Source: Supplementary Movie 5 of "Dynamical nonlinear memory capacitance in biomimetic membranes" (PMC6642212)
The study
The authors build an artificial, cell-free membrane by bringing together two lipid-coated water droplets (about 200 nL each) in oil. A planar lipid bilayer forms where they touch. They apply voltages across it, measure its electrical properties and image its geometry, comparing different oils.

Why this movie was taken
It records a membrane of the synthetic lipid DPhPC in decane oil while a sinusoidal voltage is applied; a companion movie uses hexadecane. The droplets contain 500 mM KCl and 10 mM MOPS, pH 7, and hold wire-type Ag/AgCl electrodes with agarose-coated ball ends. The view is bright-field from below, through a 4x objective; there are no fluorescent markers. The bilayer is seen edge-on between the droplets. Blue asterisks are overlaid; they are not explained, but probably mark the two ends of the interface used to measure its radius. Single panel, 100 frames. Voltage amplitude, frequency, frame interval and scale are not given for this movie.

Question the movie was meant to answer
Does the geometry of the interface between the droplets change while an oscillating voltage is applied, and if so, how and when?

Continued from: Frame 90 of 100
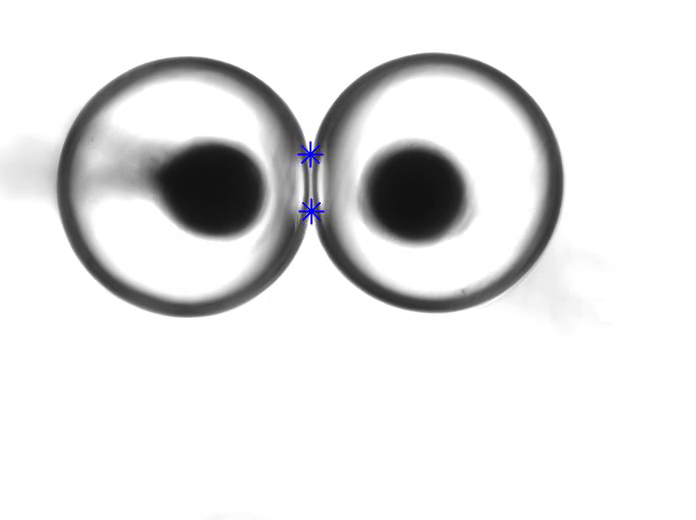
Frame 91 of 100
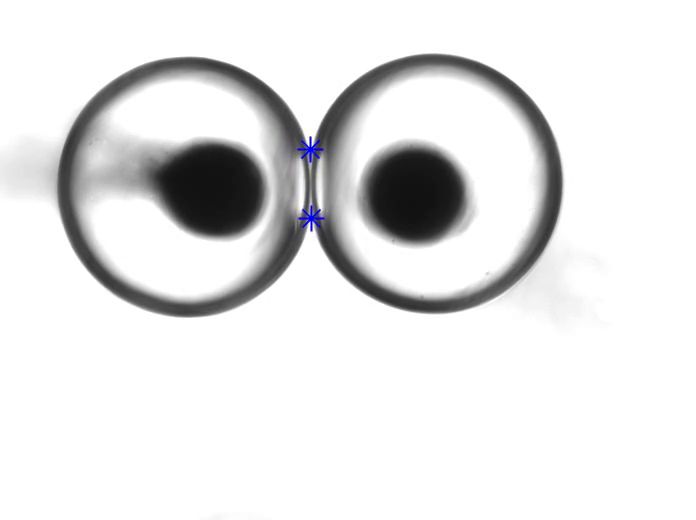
The bilayer is back in its late broad phase and has yet to unzip clearly, as expected if voltage magnitude has just passed its peak. The marked ends are about a fifth farther apart than at frame 90, or roughly 1.5-fold in area if the contact is circular, but this is not fast zipping. The specks jump again, as expected on leaving a misplaced early image, so the proper comparison is with frame 89.

Against that frame, the contact is only about 1% narrower, and about 3% narrower than its frame 88 maximum. Each step is within marker error, though together they could be the start of a retreat. The droplets' facing edges are pressed closer together than in frame 90 while the electrodes stay put, because that image caught the membrane near a minimum and this one near a maximum. The 15-image repeat predicts a steady retreat, with a minimum near frame 97 or 98.

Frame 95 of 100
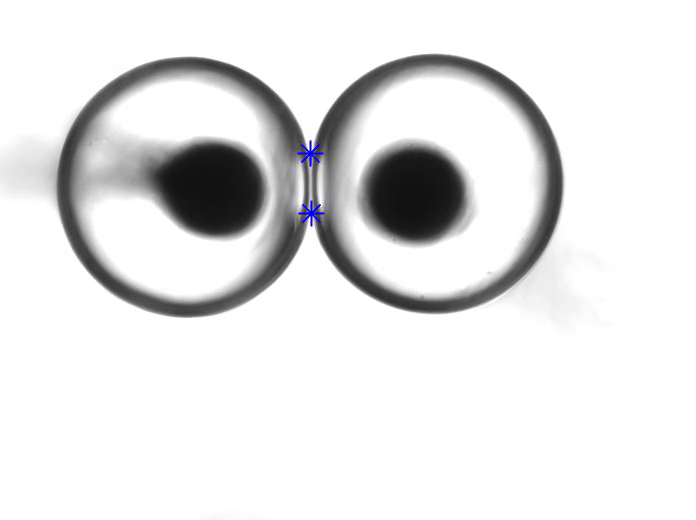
The bilayer is now clearly unzipping, probably because voltage magnitude is falling, membrane tension is recovering and the rim is peeling back into two monolayers. The marked ends close by only 1 to 2% from frame 91 to 92, then by about 4% per step on average to frame 95. That is about a seventh in all, or a quarter of the area if the contact is circular. Both ends retreat by similar amounts while the electrodes stay put and the specks make no jump, so this is a continuous retreat within the late sequence.

The slow start followed by faster closure is what a rim leaving its turning point should show, and it supports reading the slight closure at frames 89 and 91 as the beginning of unzipping. The contact is still roughly 7% wider than at its frame 80 to 81 minimum, so the narrowest phase has probably not arrived, in keeping with the minimum predicted near frame 97.

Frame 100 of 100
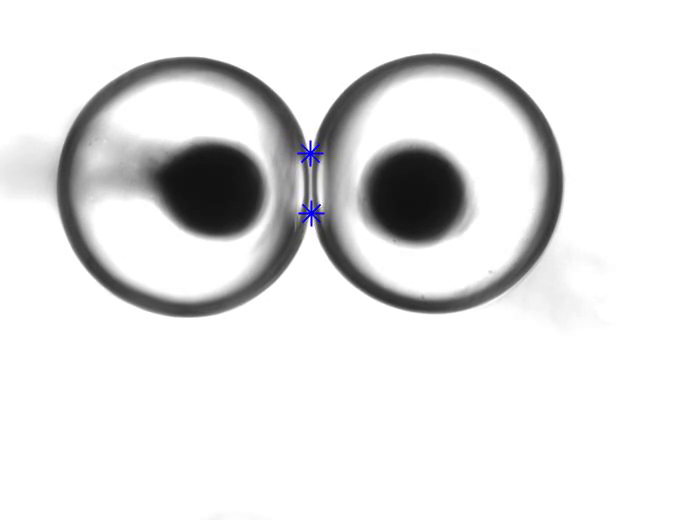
The bilayer completes its retreat and starts spreading again, probably because voltage magnitude has passed its minimum and is lowering membrane tension, letting the rim zip monolayers together. The marked ends close by about 6% to frame 98, barely change at frame 99, then separate to regain the frame 95 width at frame 100. Both ends shift while the electrodes stay put, so this is rim movement without droplet displacement.

The turn comes within about a frame of the predicted minimum, and the contact there matches its frame 80 to 81 width. The late cycles therefore show repeatable, reversible widening and narrowing with no measurable further growth, as electrowetting predicts. Lag behind voltage and membrane thinning remain undetermined.

The earliest response is also open. Frame 1 and the early images are separated from the later cycles by a stretch that is probably missing from the movie, so how quickly the contact first widened cannot be judged.

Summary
Two salt-water droplets, each coated with a DPhPC monolayer, touch in decane. Where the monolayers zip together they should form an insulating bilayer, which acts as a capacitor. Voltage probably lowers its effective tension, so more monolayer zips in at the rim; when voltage falls, the rim unzips.

The marked ends of the contact start about one-fifth of a droplet diameter apart. The contact then widens and narrows repeatedly: it is broad near frames 3–6, 20–22, 37–39, 52–56, 70–73 and 88, and narrow near frames 10–14, 29–31, 45–48, 63–65, 80–81 and 97–99. Each cycle changes its width by about a fifth to a quarter, or roughly 1.5-fold in area if it is circular. The electrodes and outer outlines stay put throughout.

Frames 2, 13, 24, 35, 46, 57, 68, 79 and 90 seem to be consecutive early images scattered by file sorting (as 10 to 18 would be among 100 to 189), so their jumps are not membrane responses. In order, they show one gradual early retreat, a rest and a hint of re-spreading. The marked minima at frames 1, 57 and 64 are exaggerated by a misplaced lower marker. Corrected for order, the later cycles repeat about every 15 images.

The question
Yes, the geometry changes: the contact widens and narrows reversibly, by rim movement without electrode movement. The movie answers "whether" and "how" clearly: the droplets' edges and the oil-filled notches beside the contact change in step with the markers. The best evidence is the gradual runs: retreat in 6–10, 39–44, 58–62 and 91–95, spreading in 48–52 and 81–85, and the turn at 98–100.

"When" is answered only partly. The rhythm is regular, but without the voltage trace or frame interval, neither lag nor the expected two contact cycles per voltage cycle can be confirmed. Edge-on bright-field cannot show nanometre thinning. A stretch of the recording is probably missing between the early images and the rest, so the first response is largely unseen.

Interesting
1. Minima keep the same width within a few per cent from the early images to the end, so closure is complete and repeatable. The early retreat is gentler than later ones, and frame 1 is a few per cent narrower than any later minimum. The first cycle may therefore have been smaller, with slow settling of decane or lipid. Low to moderate confidence, because the early broad phase is not fully shown. Test: record every image from voltage onset, with capacitance and width together.

2. Successive late broad phases reach nearly equal widths, and spreading and retreat take similar times. If they alternate between polarities, the two leaflets are electrically alike and rim drag is modest. The companion hexadecane membrane, under a voltage that may differ, changes its wider contact by only about 5%. Fairly sure of the similarity, unsure of its cause. Test: synchronise images with voltage, sweep frequency for lag and hysteresis, use matched voltages in both oils, and repeat with different lipids in the two droplets.

3. A speck in one droplet drifts one way at a nearly constant rate through the later images, without obvious reversal with the contact cycle. This could be fluid circulation, settling, or monolayer drift. Low confidence. Test: track beads and labelled lipid, with and without voltage.

